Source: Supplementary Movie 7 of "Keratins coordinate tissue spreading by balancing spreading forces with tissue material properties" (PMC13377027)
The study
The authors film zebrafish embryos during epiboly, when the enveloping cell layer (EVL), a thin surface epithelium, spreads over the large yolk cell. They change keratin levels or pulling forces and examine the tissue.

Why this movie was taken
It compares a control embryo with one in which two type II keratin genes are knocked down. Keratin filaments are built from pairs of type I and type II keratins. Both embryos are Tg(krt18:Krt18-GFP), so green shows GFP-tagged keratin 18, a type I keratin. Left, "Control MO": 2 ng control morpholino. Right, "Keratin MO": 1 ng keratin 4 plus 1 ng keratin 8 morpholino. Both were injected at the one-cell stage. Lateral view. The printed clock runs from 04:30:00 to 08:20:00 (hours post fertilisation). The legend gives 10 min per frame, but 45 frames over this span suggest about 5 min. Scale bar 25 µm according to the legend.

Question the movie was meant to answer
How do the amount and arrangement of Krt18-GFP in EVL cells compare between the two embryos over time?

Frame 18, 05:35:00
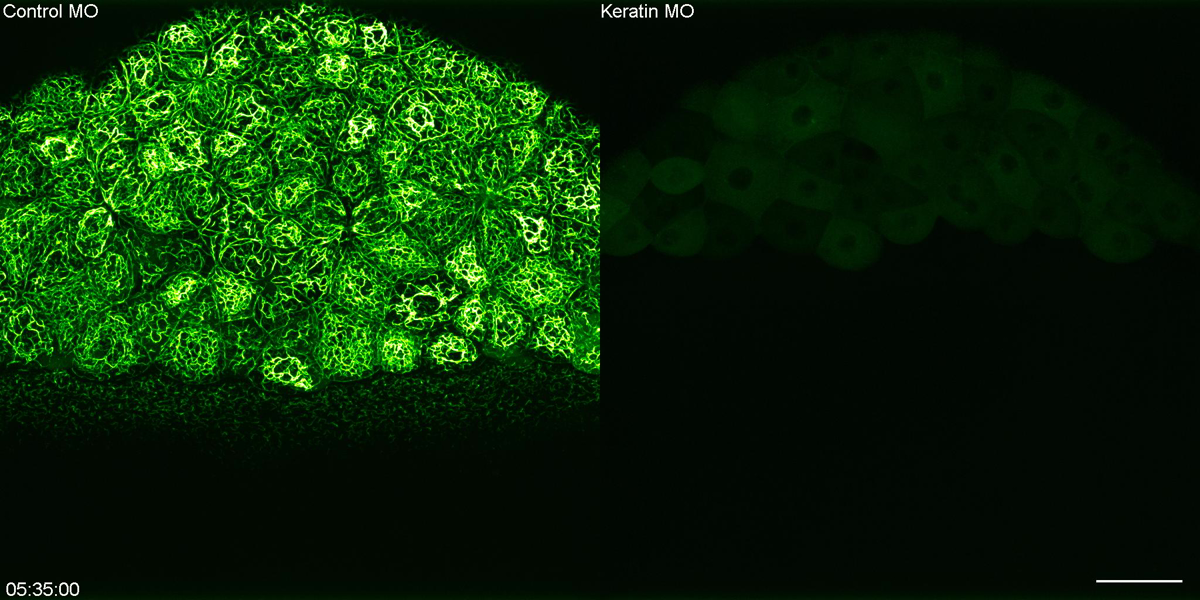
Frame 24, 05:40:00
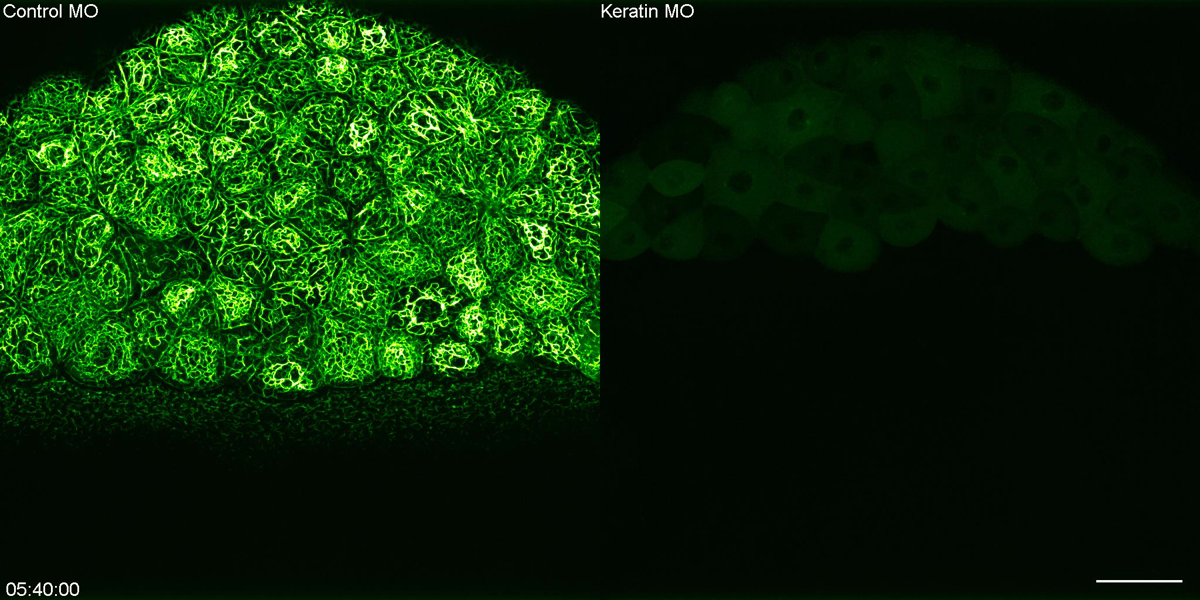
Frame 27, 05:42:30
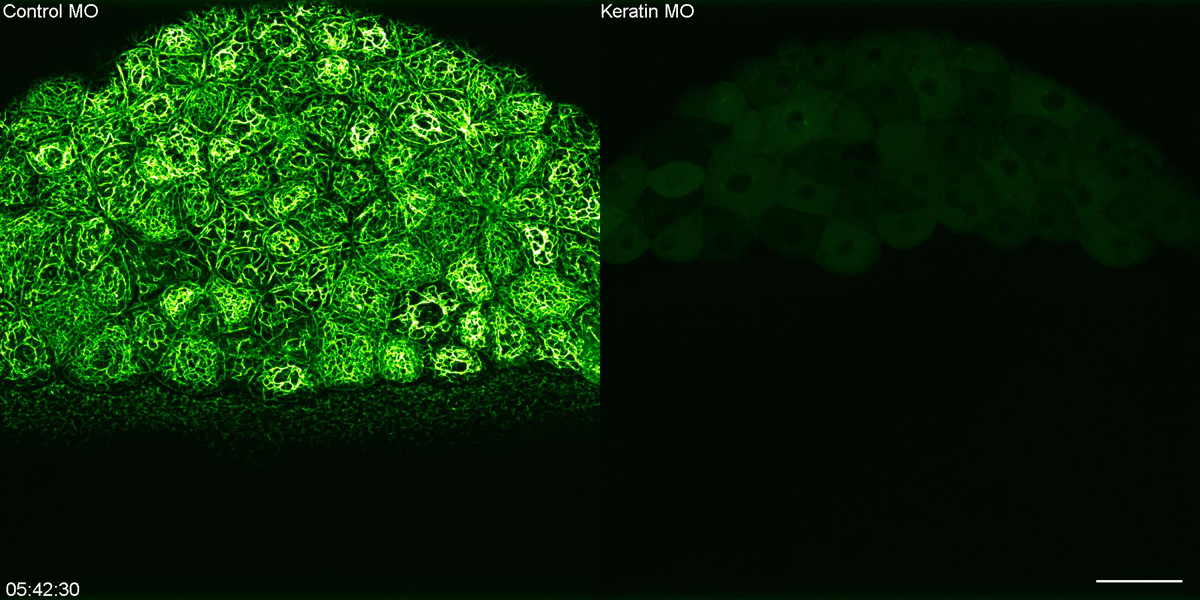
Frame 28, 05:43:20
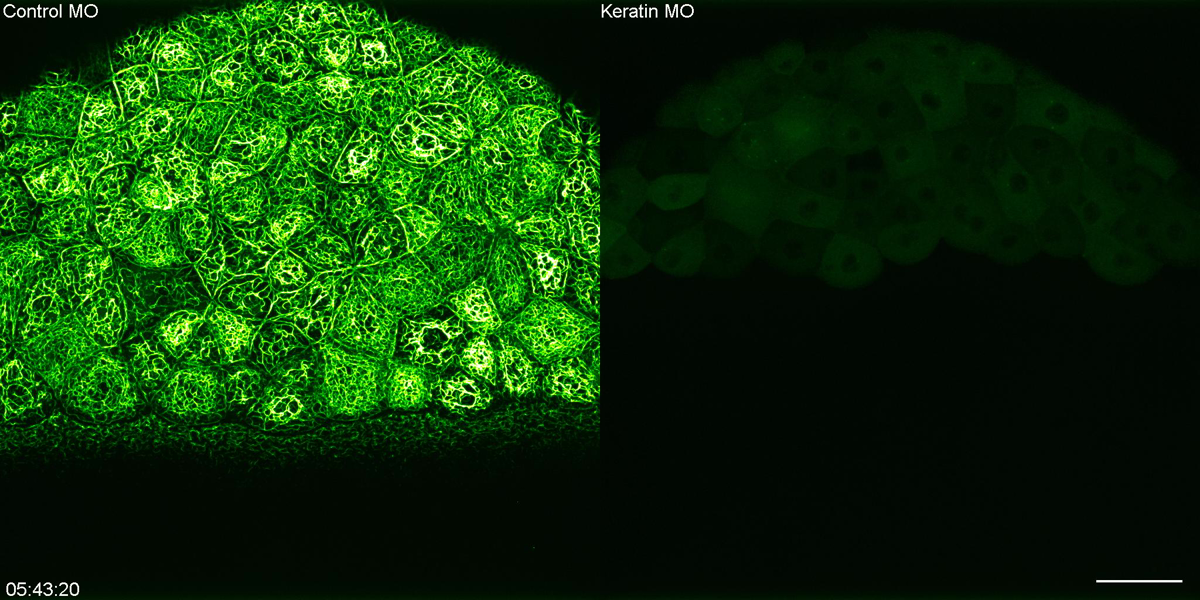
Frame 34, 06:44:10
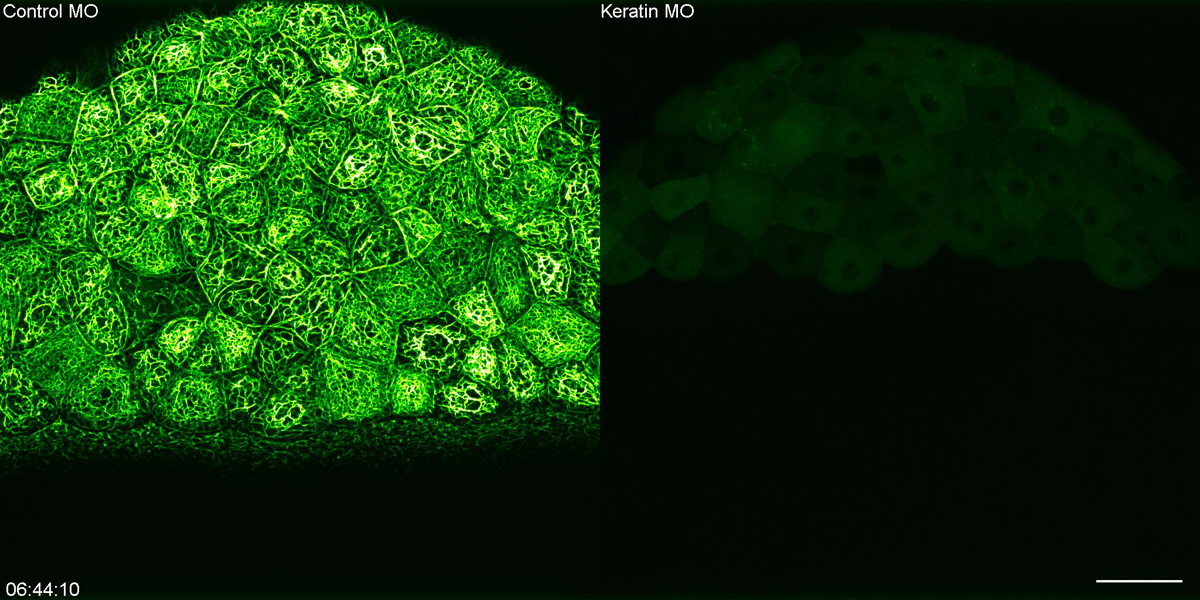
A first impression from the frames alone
Dividing control EVL cells keep their keratin filaments, and the furrow gathers them into an hourglass bundle. Seen: opposed notches pinch each cell while Krt18-GFP bundles fan out on both sides of a bright waist, and the upper cell is later two cells. Known: many epithelial cells partly dissolve or disperse keratin in mitosis, so retention through furrowing is worth a second look. Inference: the cortex may drag an intact, desmosome-anchored network inward, letting the sheet stay load-bearing while a cell divides. The bundle could also resist the furrow and slow abscission. Chromosomes and membrane are unlabelled, so the division reading rests on shape and outcome.

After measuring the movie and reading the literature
Dividing surface cells keep some keratin filaments
In one control zebrafish embryo, all seven surface cells seen furrowing or just divided still had visible keratin filaments, and in the clearest three the furrow gathered them into a bright hourglass.

As zebrafish epiboly proceeds, cells of the enveloping layer (EVL) still divide. Many cell types loosen or dissolve keratin in mitosis, so the fate of the network here is a fair question. The limits come first: chromosomes, membrane and myosin are unlabelled and the images are projections. Division rests on shape and outcome; mitotic phase, the pulling force and any effect on the furrow are untested.

The reader's observation holds, and there are more cases than it listed. I noticed seven furrowing or freshly split cells in the control panel; all seven had visible filaments and three showed a clear hourglass. In cell A, opposed notches narrow the waist from about 18 to 9 pixels (frames 30-34), its signal rises from 105 to 172, then falls to 111 as a cleft divides it at frame 36. Two adjacent cells remain. Marginal cell B forms a bright hourglass but is not seen to finish. Cell C shows one too and is two cells after the next jump. By eye, Movie 5 adds four events, one control and three CARhoA; Movie 3 adds one faint event; Movie 1 adds none.

Several measurements are less friendly. B's rise from 90 to 200 is partly a dark hole closing, and column peaks rise only from 196 to 250, near saturation. C's automatic width does not narrow steadily. Texture supports filaments in A, C and E (0.46-0.57 against 0.25-0.27 in smooth patches), but one smooth-patch reading, 0.42, exceeds a presumed pre-divider, 0.36. Dividing cells A and E are dimmer than several neighbours. Partial disassembly, or a cortical remnant, therefore remains possible.

The movie is five bursts joined by jumps of 18-25 pixels, so no rates are given. Not every radial pattern is a division: one smooth patch closes without making two cells.

The mechanism is only partly supported. That the furrow draws filaments inward is a natural inference from A. That the sheet stays load-bearing, or that the bundle slows abscission, is untested. Neighbours' tips also enter the notches.

I found no report of this in the parts of the source paper read, including Fig. 3 for this experiment; Figs 4-7 and Referee Figure 1 were not viewed. The nearest paper opened shows keratin dots persisting through mitosis in mouse trophectoderm, with a transient diffuse rise. Persistence is thus a known kind of behaviour. What is left as new is a visible mesh gathered at the furrow in living EVL, seen clearly in three cells of one embryo and by eye in another movie.

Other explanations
1) The bundle belongs to neighbours drawn into the notch: partly true, since neighbours' keratin-rich tips enter the notches in A and B; as the whole explanation about 0.07, because the waist fans into both halves.
2) Most keratin disassembles and only an apical or cortical remnant stays: about 0.4. Dimmer, finer mesh favours it; visible filaments across the cell argue only against complete loss. Projections cannot decide.
3) Apical constriction or extrusion: about 0.03 for A and C, which make two cells. It does occur here: patch D (480,165; frames 8-18) shrinks under radial filaments without dividing.
4) Display scaling, saturation or splicing: below 0.02 for the hourglass itself. Brightness jumps fall at frames 11, 18, 28, 37, while A rises and falls within one burst. Placement and saturation do inflate or clip the numbers for B.
5) Krt18-GFP itself stabilises filaments that would otherwise dissolve: about 0.15, not testable here.
Rivals 2 and 5 qualify the reading and can hold together with it.

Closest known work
Nearest opened: PMC4355630 (keyword passages), Krt8-YFP knock-in mouse. In dividing trophectoderm junctional keratin dots persist throughout mitosis; diffuse cytoplasmic signal rises on entry and clears at the end. Same: living early-embryo epithelium, keratin partly retained. Different: dots plus a diffuse rise; no furrow hourglass in the passages read. Left as new: a visible mesh at the furrow, gathered into an hourglass, in zebrafish EVL.
PMC6744490 (keyword passages; the mitosis result is from the abstract): vimentin forms a cortical framework with actin in mitosis. Same: an intermediate filament persisting in division. Different: vimentin, cultured cells.
PMC7010626 (not opened; abstract opening): keratin networks built at desmosomes, not division.
PMC13377027 (source, passages): not reported there.
Recalled leads, not opened and not tests: PtK cells retaining keratin through mitosis, other epithelial lines dispersing it, filamentous keratin in dividing mouse blastomeres. The literature search was limited to title and abstract words.

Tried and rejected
Automatic width of cell C: no steady narrowing, counted against a general narrowing claim. Texture as proof of filaments: overlaps one smooth-patch reading, so used only as support. Automatic margin tracking jumped between edges; only registration shifts are used. Furrow rates: rejected, unreliable time base. Search for a dividing cell with diffuse keratin: the one candidate followed, patch D, closed without dividing. Morphant comparison: almost no filaments. Not run: a matched series of waist-sized circles at non-dividing sites; the two halves of A and flanks of B are the only internal controls.

